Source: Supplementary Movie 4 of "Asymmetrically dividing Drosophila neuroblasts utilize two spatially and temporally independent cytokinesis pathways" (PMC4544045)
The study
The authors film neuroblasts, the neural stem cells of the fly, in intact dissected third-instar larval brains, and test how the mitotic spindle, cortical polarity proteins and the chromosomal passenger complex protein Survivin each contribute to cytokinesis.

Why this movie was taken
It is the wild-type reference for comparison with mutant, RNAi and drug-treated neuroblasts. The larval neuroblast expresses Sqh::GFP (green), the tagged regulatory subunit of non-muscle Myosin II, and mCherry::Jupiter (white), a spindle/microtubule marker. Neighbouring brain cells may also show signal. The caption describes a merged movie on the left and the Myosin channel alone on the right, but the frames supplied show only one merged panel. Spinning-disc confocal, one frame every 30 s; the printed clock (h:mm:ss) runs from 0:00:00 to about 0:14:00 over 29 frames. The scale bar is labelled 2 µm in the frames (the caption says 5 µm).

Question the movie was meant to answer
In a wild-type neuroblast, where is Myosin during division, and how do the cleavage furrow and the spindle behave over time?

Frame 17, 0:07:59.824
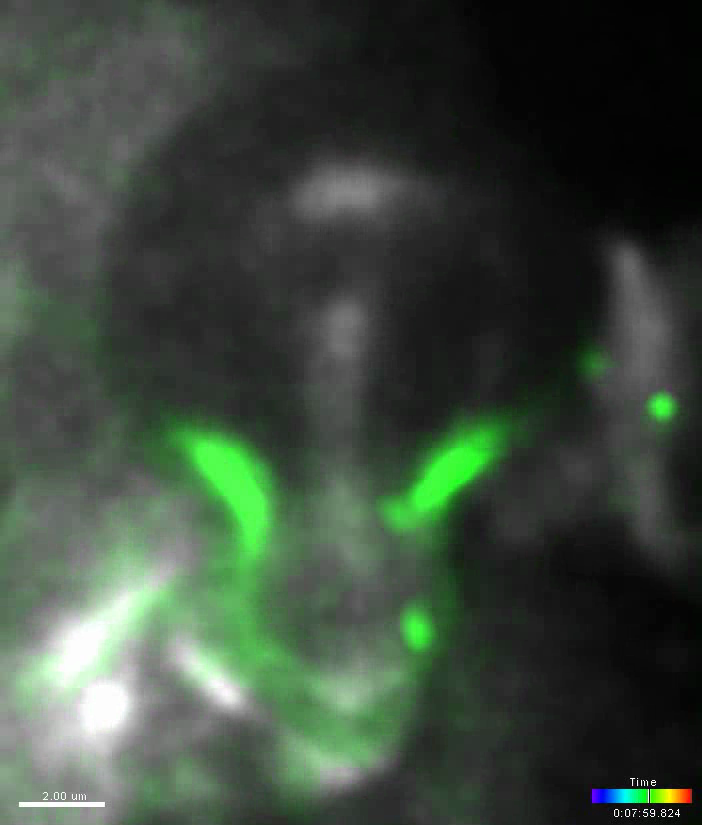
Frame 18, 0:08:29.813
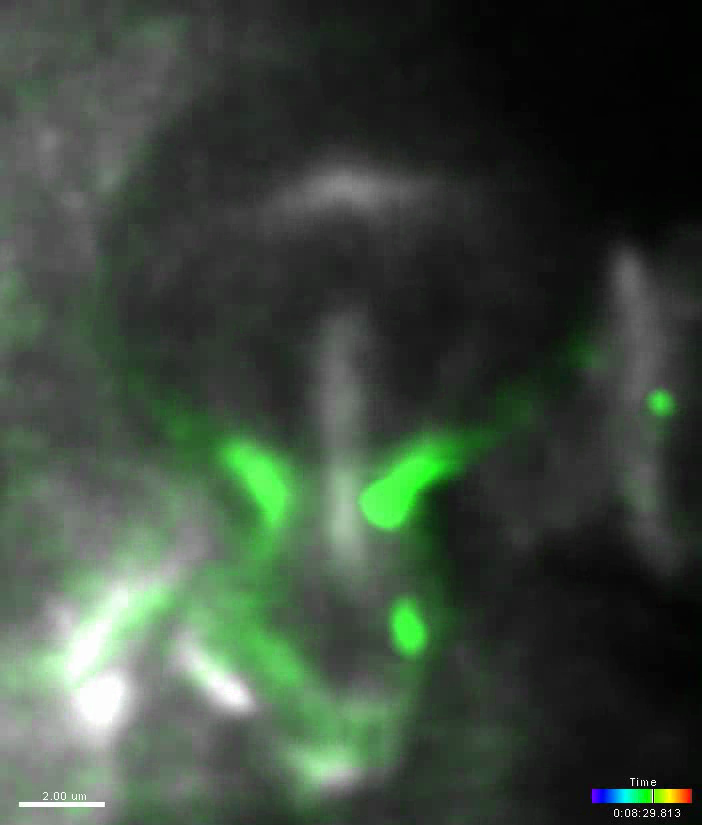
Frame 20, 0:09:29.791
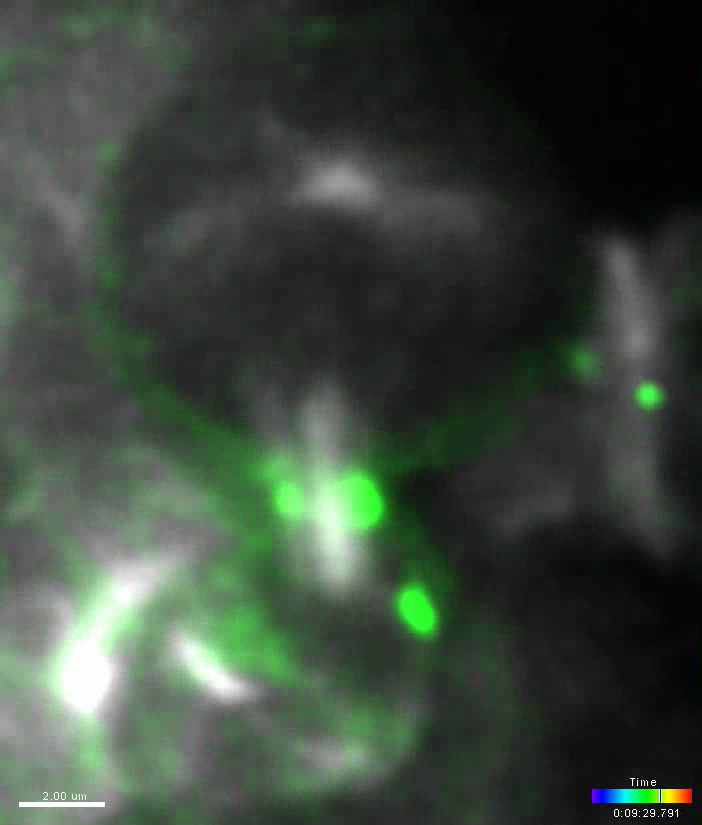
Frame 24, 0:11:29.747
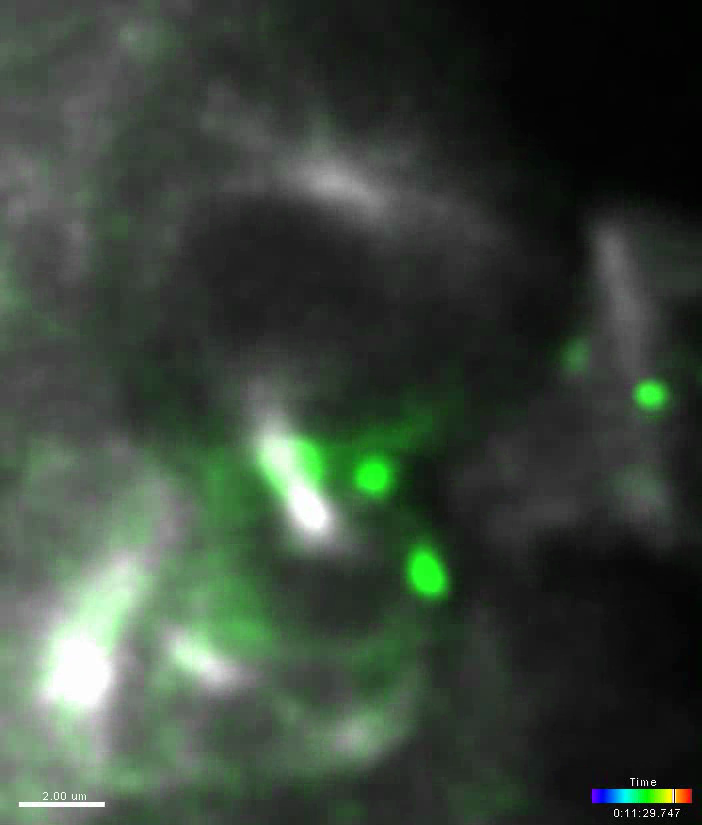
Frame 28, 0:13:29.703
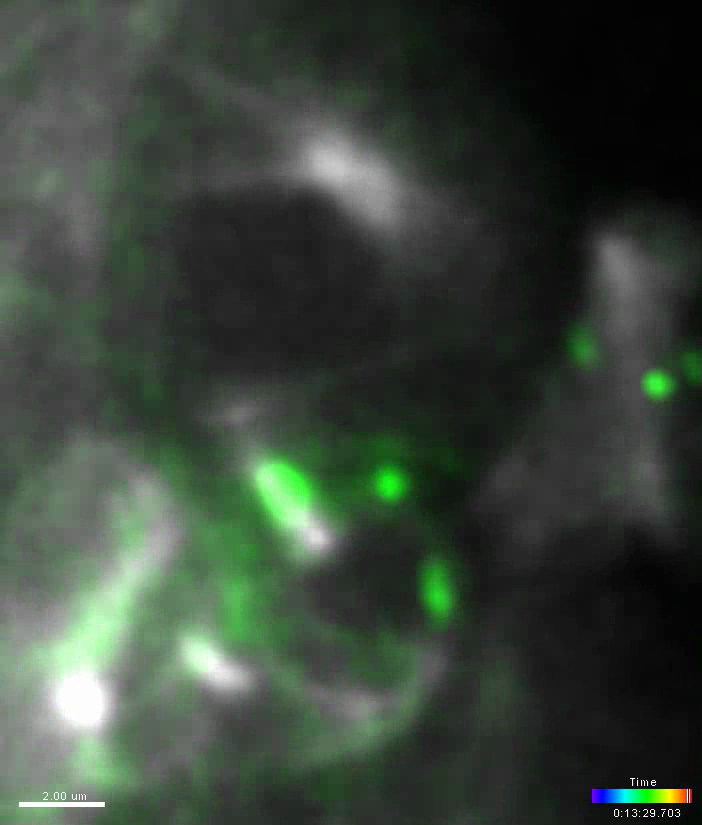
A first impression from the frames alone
The contractile ring appears to grow and shed one compact Myosin bead, on one side only. Seen: at 8:00 a small dim Myosin bead lies just ahead of the ring segment on this side. By 8:30 that ring edge is a large rounded tip, clearly bigger than the opposite one. At 10:00-10:30 a round spot pulls away while the rest of the ring collapses onto the microtubules. It stays at the new interface and shrinks. In the last two frames a fainter Myosin patch lies beside it, as if it were breaking up into the interface. Established: contractile rings lose material as they close, and rings can shed membrane and ring proteins. Inference: because the bead enlarges with ring compaction, it may form from ring material rather than being only an old remnant swept in. A shed packet would be a discrete way to dispose of Myosin on one side, alongside the diffuse cortical efflux. Bead and ring tip are not resolved from 8:30 to 9:30, so the origin is open.

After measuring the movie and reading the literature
Bead at the closing furrow: perhaps old midbody
In one dividing fly neural stem cell a round spot of Myosin comes away from one side of the closing furrow, but where it came from cannot be tracked, and one sister movie shows a similar sequence with a spot already present before furrowing, so an old midbody remnant swept in is somewhat more likely than a packet newly shed by the ring.

The origin of this bead cannot be settled from the movie. I could not track it back to any earlier object, and no midbody marker, membrane marker or z-stack exists to test what it is.

What is seen, in one cell, is sound. A dim Myosin knob tips the right-hand ring section at 8:00; by 8:30 the tip is a large rounded club; from about 10:00 to 10:30 a round spot separates and stays at the new neuroblast/GMC interface, on one side only. That the ring made and shed it is inference.

The best alternative is an old midbody remnant swept in by the furrow. In Movie 6, a rod mutant in colcemid, a bead is on the cortex at the first frame, becomes part of a smooth Myosin segment, and a round bead later pinches from that segment's tip on the same side. Strict linking breaks at frame 16 or 18, so identity is likely but unproved, and a failing mutant furrow is only an analogy. Fig 5a shows two beads in one wild-type cell from prometaphase, and two at the GMC afterwards. A separation like this was seen in 1 of 4 other Myosin movies; the 2 wild-type-background ones close without it.

Brightness is weak evidence either way. The GMC-side bead, attached to no ring, also brightens and dims, and levels correlate (0.83), but frame-to-frame changes do not over all frames (0.31), and the new bead falls relative to the neighbour's bead, from 1.93 to 1.25. Focus drift and real loss may both contribute; clipping limits all of it. A faint cortical focus in frames 11-13 could be a precursor, but it does not link to the bead.

The source paper says Myosin labels wild-type midbodies for several divisions; its figures do not analyse such beads. The nearest paper I opened reports that old midbodies pass to the next GMC in 34 of 51 neuroblast cycles. Shedding is known in S2 cells for Anillin and Septin, while neuroblast Myosin is described as leaving the ring diffusely.

My judgement: old remnant 55%, ring-derived 25%, section geometry 12%, neighbour's bead 8%. Of the ring-derived share, I put the novel one-sided Myosin packet at 20%. Full z-stacks from before mitosis with a midbody marker, or photoconverted ring Myosin, would decide it.

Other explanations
1. Bead formed and shed by the ring, the first reader's inference (about 25%). For: first seen at the ring tip, enlarges as the ring compacts, released as the ring collapses; late-ring shedding is established in S2 cells for Anillin and Septin. Right-side bright signal rises 274k to 392k over frames 20-22, compatible with compaction but also with focus. Against: Movies 1 and 3 (2 of 2 wild-type-background movies) close without a visible shed bead; Movie 6 gives a similar picture with a bead present beforehand.
2. Section geometry (about 12%): an oblique section through a tilting ring or fold gives a large round tip. For: the spindle remnant tilts from frame 21, and the left tip is much dimmer (64-128k against 274-392k on the right, frames 20-23). Against: the spot stays separate for 7 frames.
3. Bead in a neighbouring or older daughter cell carried alongside (about 8%). For: free-standing Myosin beads are common here, two by the right-hand neighbour. Against: it first appears at the ring tip and stays at the new interface. No membrane marker, so untested.

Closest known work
Nearest opened: PMC6138640 (passages read). Pavarotti-GFP midbodies in larval neuroblasts stay at the neuroblast/GMC interface and pass to the next GMC in 34/51 cycles; the neuroblast internalises them in 17/51. Same cell and the expected fate of an old midbody; differs in marker, and the passages read do not describe merging with the ring.
PMC4544045 (source, opened): Myosin persists at midbodies for several divisions; beads swept into a ring not described.
PMC5569077 (passages read): same cell and Sqh::GFP; diffuse Myosin efflux from the ring, then loss except at the midbody; no shed bead in those passages.
PMC7575755 (passages read): review; S2 cells shed Anillin/Peanut from the late ring/nascent midbody ring, the F-actin probe does not shed. Nearest precedent for shedding; different cargo and cell.
PMC3824009 (primary shedding paper): not in the open collection.
PMC5680339: search hit only, not opened.
Left as new: only the possibility, untested, that Myosin itself leaves the ring as one bead.

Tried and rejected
Backward linking of the main bead from frame 17: failed at two filter scales. Forward linking of the Movie 6 bead: an earlier tracker drifted up the ring; strict nearest-peak linking breaks at frame 16 or 18, so my first account, which leaned on Movie 6 as the same object throughout, is weakened. Shared-dimming test: rho 0.83 on levels, but 0.31 on frame-to-frame changes; not relied on. Left/right ring totals as a conservation test: unusable because of clipping and a single plane. Pav movie: foci saturated and too many to assign.

